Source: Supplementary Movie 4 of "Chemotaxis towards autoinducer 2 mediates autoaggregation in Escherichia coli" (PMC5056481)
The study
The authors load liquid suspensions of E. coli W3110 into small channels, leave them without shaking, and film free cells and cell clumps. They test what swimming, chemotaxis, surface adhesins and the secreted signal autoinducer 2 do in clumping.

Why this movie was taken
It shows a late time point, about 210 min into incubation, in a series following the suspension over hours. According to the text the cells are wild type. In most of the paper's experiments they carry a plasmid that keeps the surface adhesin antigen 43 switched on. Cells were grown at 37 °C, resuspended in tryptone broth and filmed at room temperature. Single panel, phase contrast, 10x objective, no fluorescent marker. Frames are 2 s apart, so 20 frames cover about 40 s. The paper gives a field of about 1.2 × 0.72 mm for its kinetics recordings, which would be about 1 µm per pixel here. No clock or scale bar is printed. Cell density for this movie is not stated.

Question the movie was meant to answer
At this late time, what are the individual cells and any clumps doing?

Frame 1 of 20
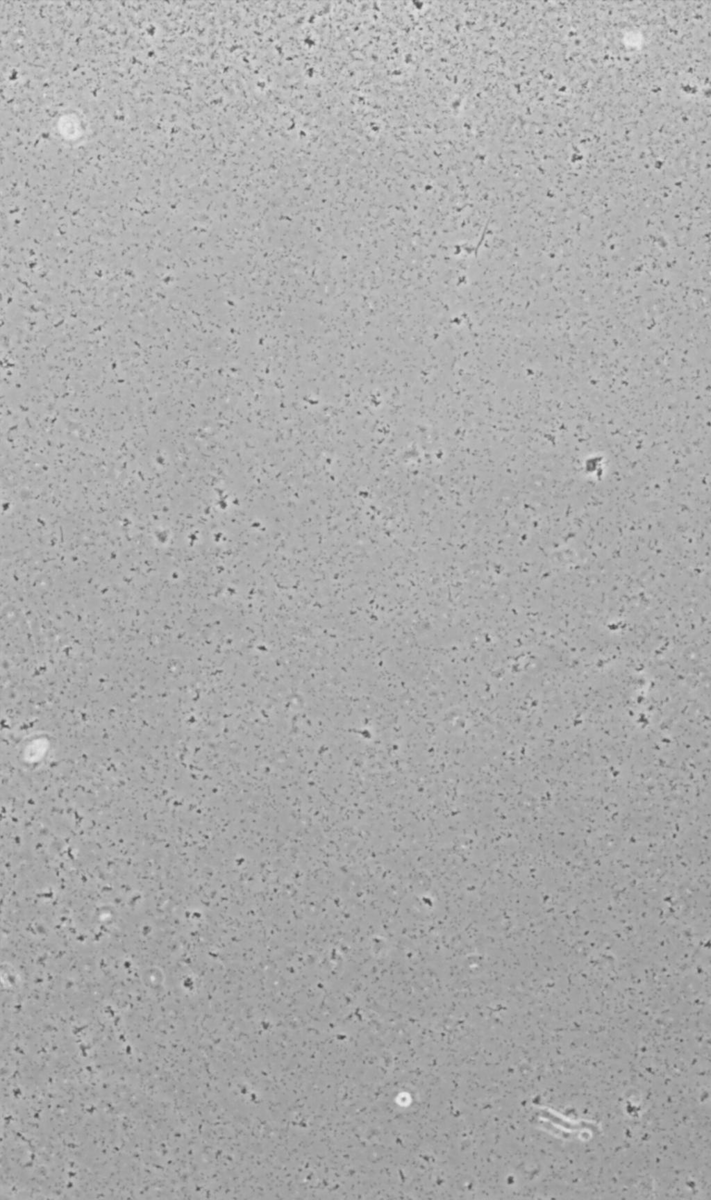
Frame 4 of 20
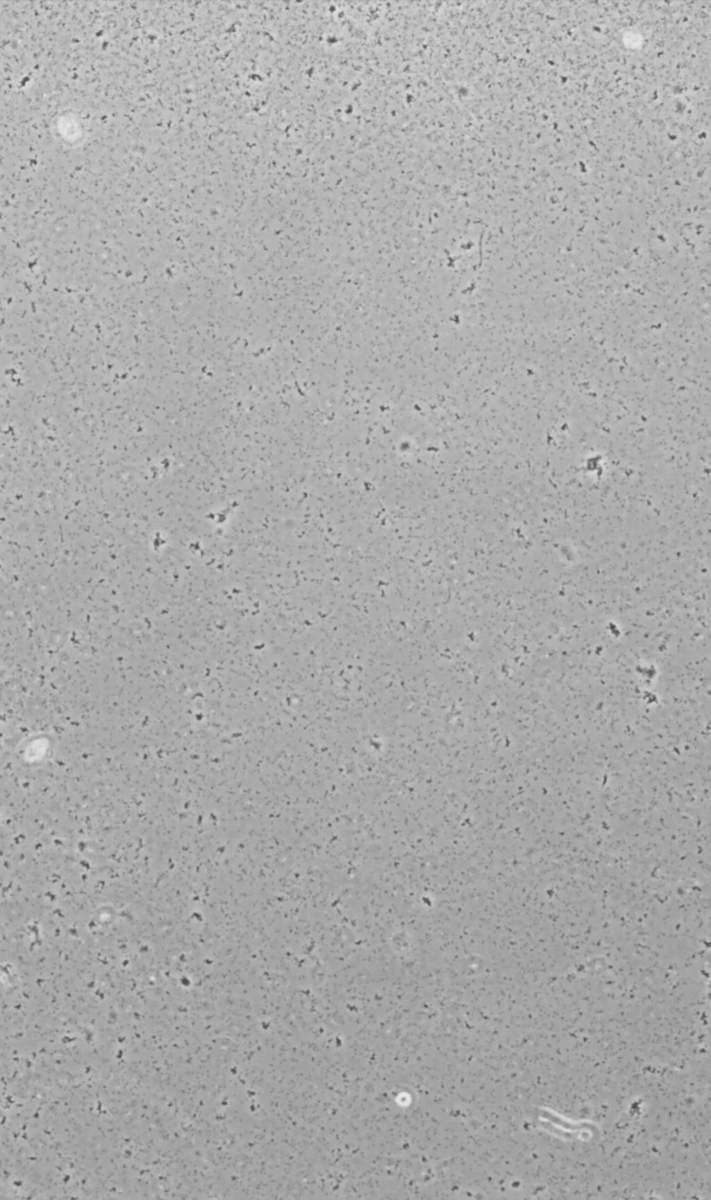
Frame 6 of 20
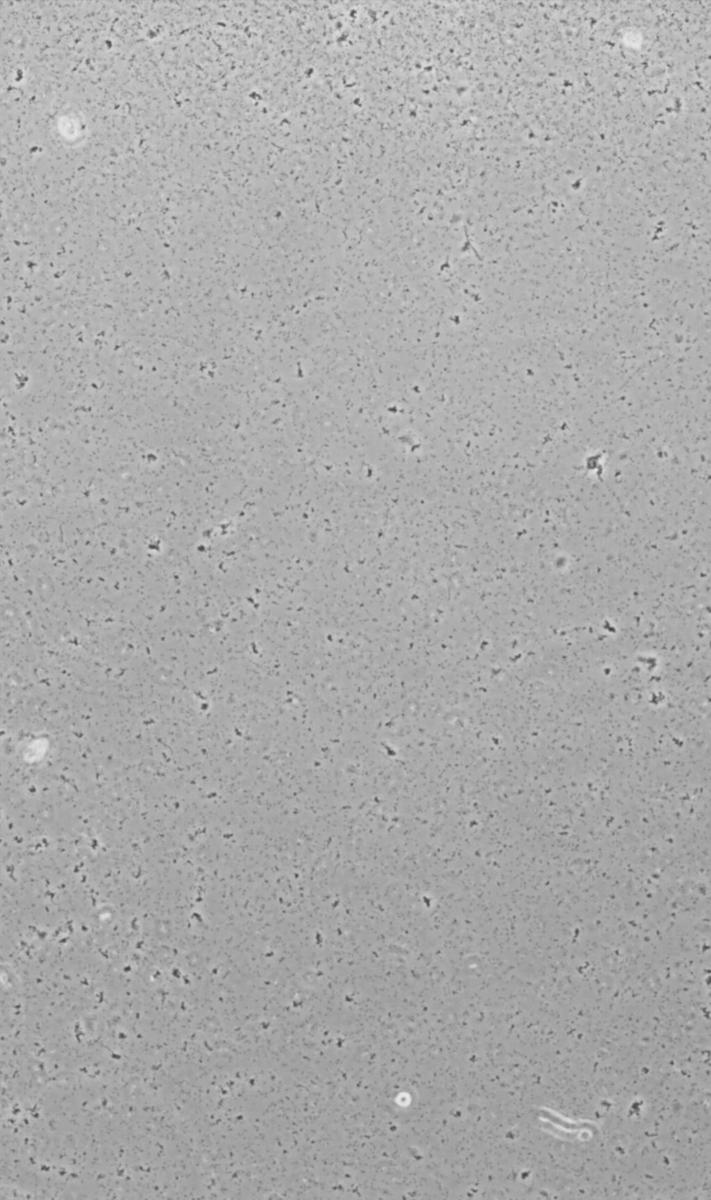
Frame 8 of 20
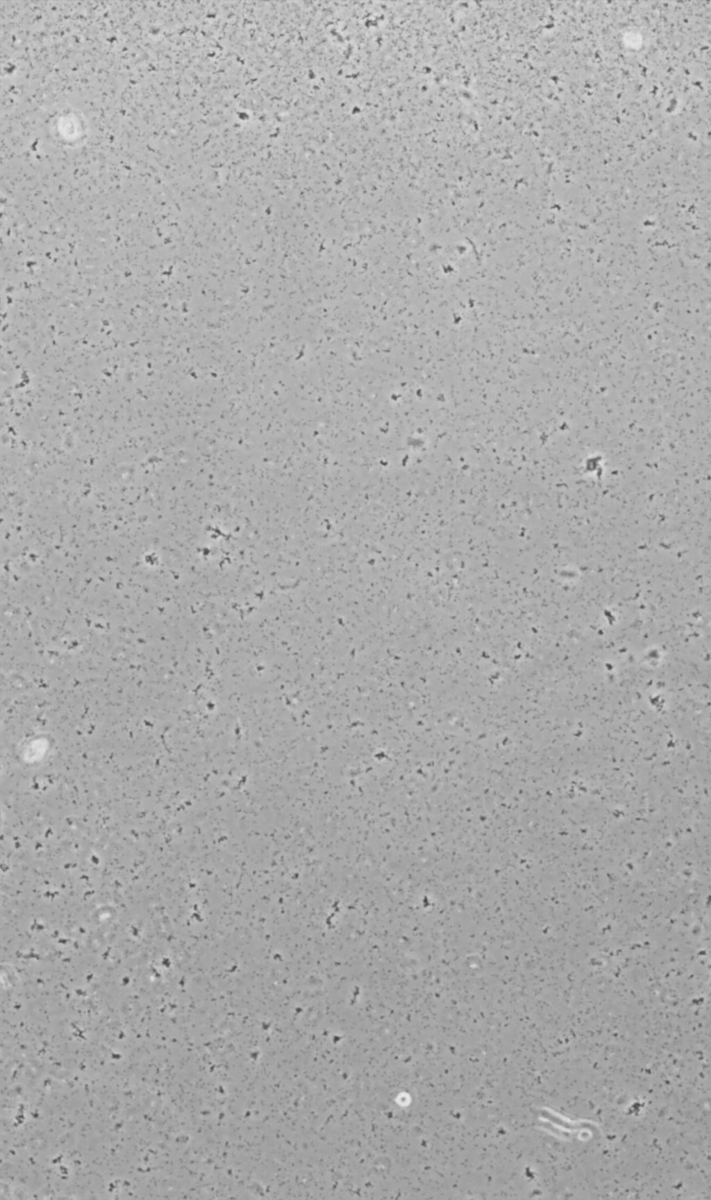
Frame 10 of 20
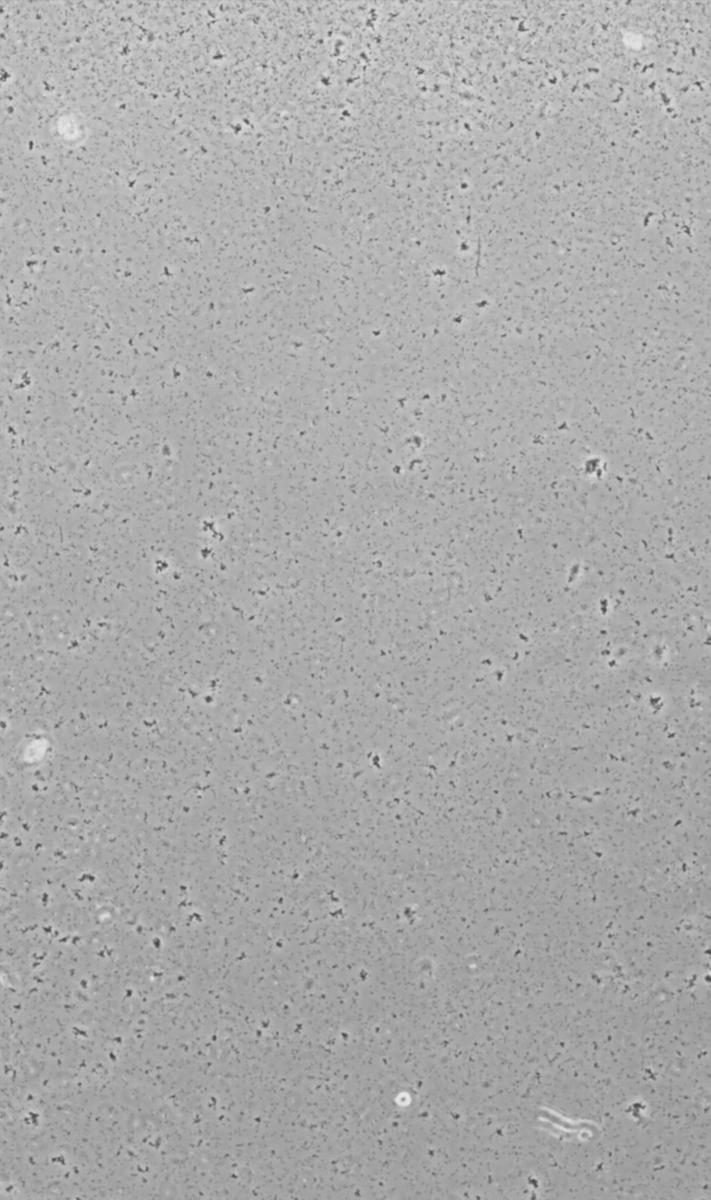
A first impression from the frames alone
A still clump abruptly departs, travels tens of micrometres, then stops again. Seen: this compact clump holds one position through about frames 1–8 (14 s). It then changes outline and moves steadily down and to the left in small steps, by roughly 50 µm (read by eye from the close-up), until about frame 15. It stays near its new place through frame 20, still compact. The notes mention clumps that hold their places, but not this departure and re-arrest. Inference: the clump may have been held by a few adhesive contacts to the channel wall, pulled free by attached swimmers, and stuck again. Reversible anchoring would let preformed clumps search the surface and would be a route to clump–clump meetings that needs no free-cell recruitment. A switch between balanced and net flagellar thrust could also produce stop–go–stop motion without any wall bond.

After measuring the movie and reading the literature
A resting bacterial clump sets off, then dawdles
One small clump of E. coli lay still for about 13 seconds, then travelled about 55 micrometres, changing outline on the way, and ended up jittering around a new spot instead of sticking firmly to it.

What drove this clump is untested: flagella are invisible here and no movie of non-motile cells exists. What is seen is one departure, in one clump of this movie.

The clump starts at about x 427, y 901 px and rests through frame 7 with a scatter of 0.36 px per axis and a displacement that does not grow with time. From frame 8 it moves down and left by about 55 px in 14 s, roughly 4 µm/s, with displacement growing as for directed motion. No other clump comes within 45 px, so it is one body, and fixed marks hold still.

The reported second stop is overstated. The clump stays near x 381, y 928, but its steps are about five times those of the first rest (3.8 against 0.74 px rms) and its axis keeps turning. It loiters, or is loosely tethered at most.

Thermal motion would give about 2 µm in this time (inference). Shared flow is unlikely: clumps within 150 px have no mean drift and a mobile one about 90 px away went the opposite way; the background shows no matching shift, and the same measurement recovers an injected one. Propulsion by attached cells is therefore the best inference. The first rest does not prove a wall bond, because a passive sedimented clump would also barely move.

Newly docked cells might have started the run: a protrusion appears at frame 8. But comparable clumps darken as much and pooled departures show no mass gain.

How common is it? My first, loose counts suggested frequent switching in every movie, but contacts and segmentation errors inflated them. Requiring isolated clumps, departures were 1 of 2 here, 2 of 109 in Movie 1, 2 of 63 in Movie 2 (ΔcheY) and untestable in crowded Movie 3. The other four were slower (1.3-2.5 µm/s) and shorter (21-27 px), and none of the five was re-pinned. Viewed, three of those four are one moving body and one is touched by a small body first. So departures occur without CheY, but stop-go-stop is not established.

The passages and figures examined in the source paper deal with clump size, number and area, not travel. The nearest known result is the Caulobacter rosette, which self-propels at 3.6 ± 2.3 µm/s with pauses and wall rolling; E. coli rafts at an air-liquid surface move and merge too. What is left is a modest new case in a new setting. Paralysed-motor clumps and faster wall-focused imaging would decide the cause.

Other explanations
1. Adhesive wall bond broken by swimmers, then re-bonded (first reader). Release about 0.3 as part of the above; firm re-bonding by frame 20 about 0.05. For: flat MSD in dwell. Against: a passive sedimented clump would move only a micrometre or so in that time; after the run it keeps stepping and turning; 0 of 5 strict departures were re-pinned. A loose tether remains possible.
2. Start triggered by docking of motile cells. About 0.25. For: side protrusion at frame 8, darkness 1369 against 1165 ± 74; one other event with a small body touching first. Against: other clumps also darken; pooled departures show no mass gain over resting controls (p=0.08; a check, last Movie 2 segment not run).
3. Local flow or convection. About 0.05. Against: checks.
4. Identity swap or tracking error. Below 0.03.
5. Drift, splice or focus jump. Below 0.02.

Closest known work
Nearest: PMC7568532 (opened, passages), Caulobacter rosettes self-propel at 3.6 ± 2.3 µm/s, pause, and roll near walls; one motor can suffice. Same: multicellular clump, speed, pauses, turning body. Differs: species and holdfast rosettes; pauses noticed over 10 min or longer, attributed to the power source during cell division. Left as new: only the setting (antigen-43 E. coli clumps in a closed channel) and one clear, long departure from rest.
PMC5822344 (opened, part): E. coli microcolony rafts at an air-liquid interface, driven by uncoordinated edge cells; swimmers and small colonies merge with larger ones. Covers the clump-clump meeting idea. Differs: interface, circular paths, no stop-and-go in the part read.
PMC6023875 (opened, passages): E. coli tow 1.4-2.2 µm beads at 10-13 µm/s. Same: cells tow a load. Differs: single beads.
PMC6605025 and PMC8755817: seen in searches, not opened.

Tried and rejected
Stop-go-stop as a repeated behaviour: 0 of 5 strict departures re-pinned; the target itself fails a strict rest-run-rest rule, 0 of 80 tracks. Common switching in all movies: loose counts shrank to 1 of 2, 2 of 109, 2 of 63 and 0 of 0 under isolation rules. Docked cells as trigger: no median mass gain, and darkening is common. Local flow: no matching drift, detector checked with an injected shift. Identity swap: no second clump nearby. A check failed on a missing module; one Movie 2 segment in a check was not reached.

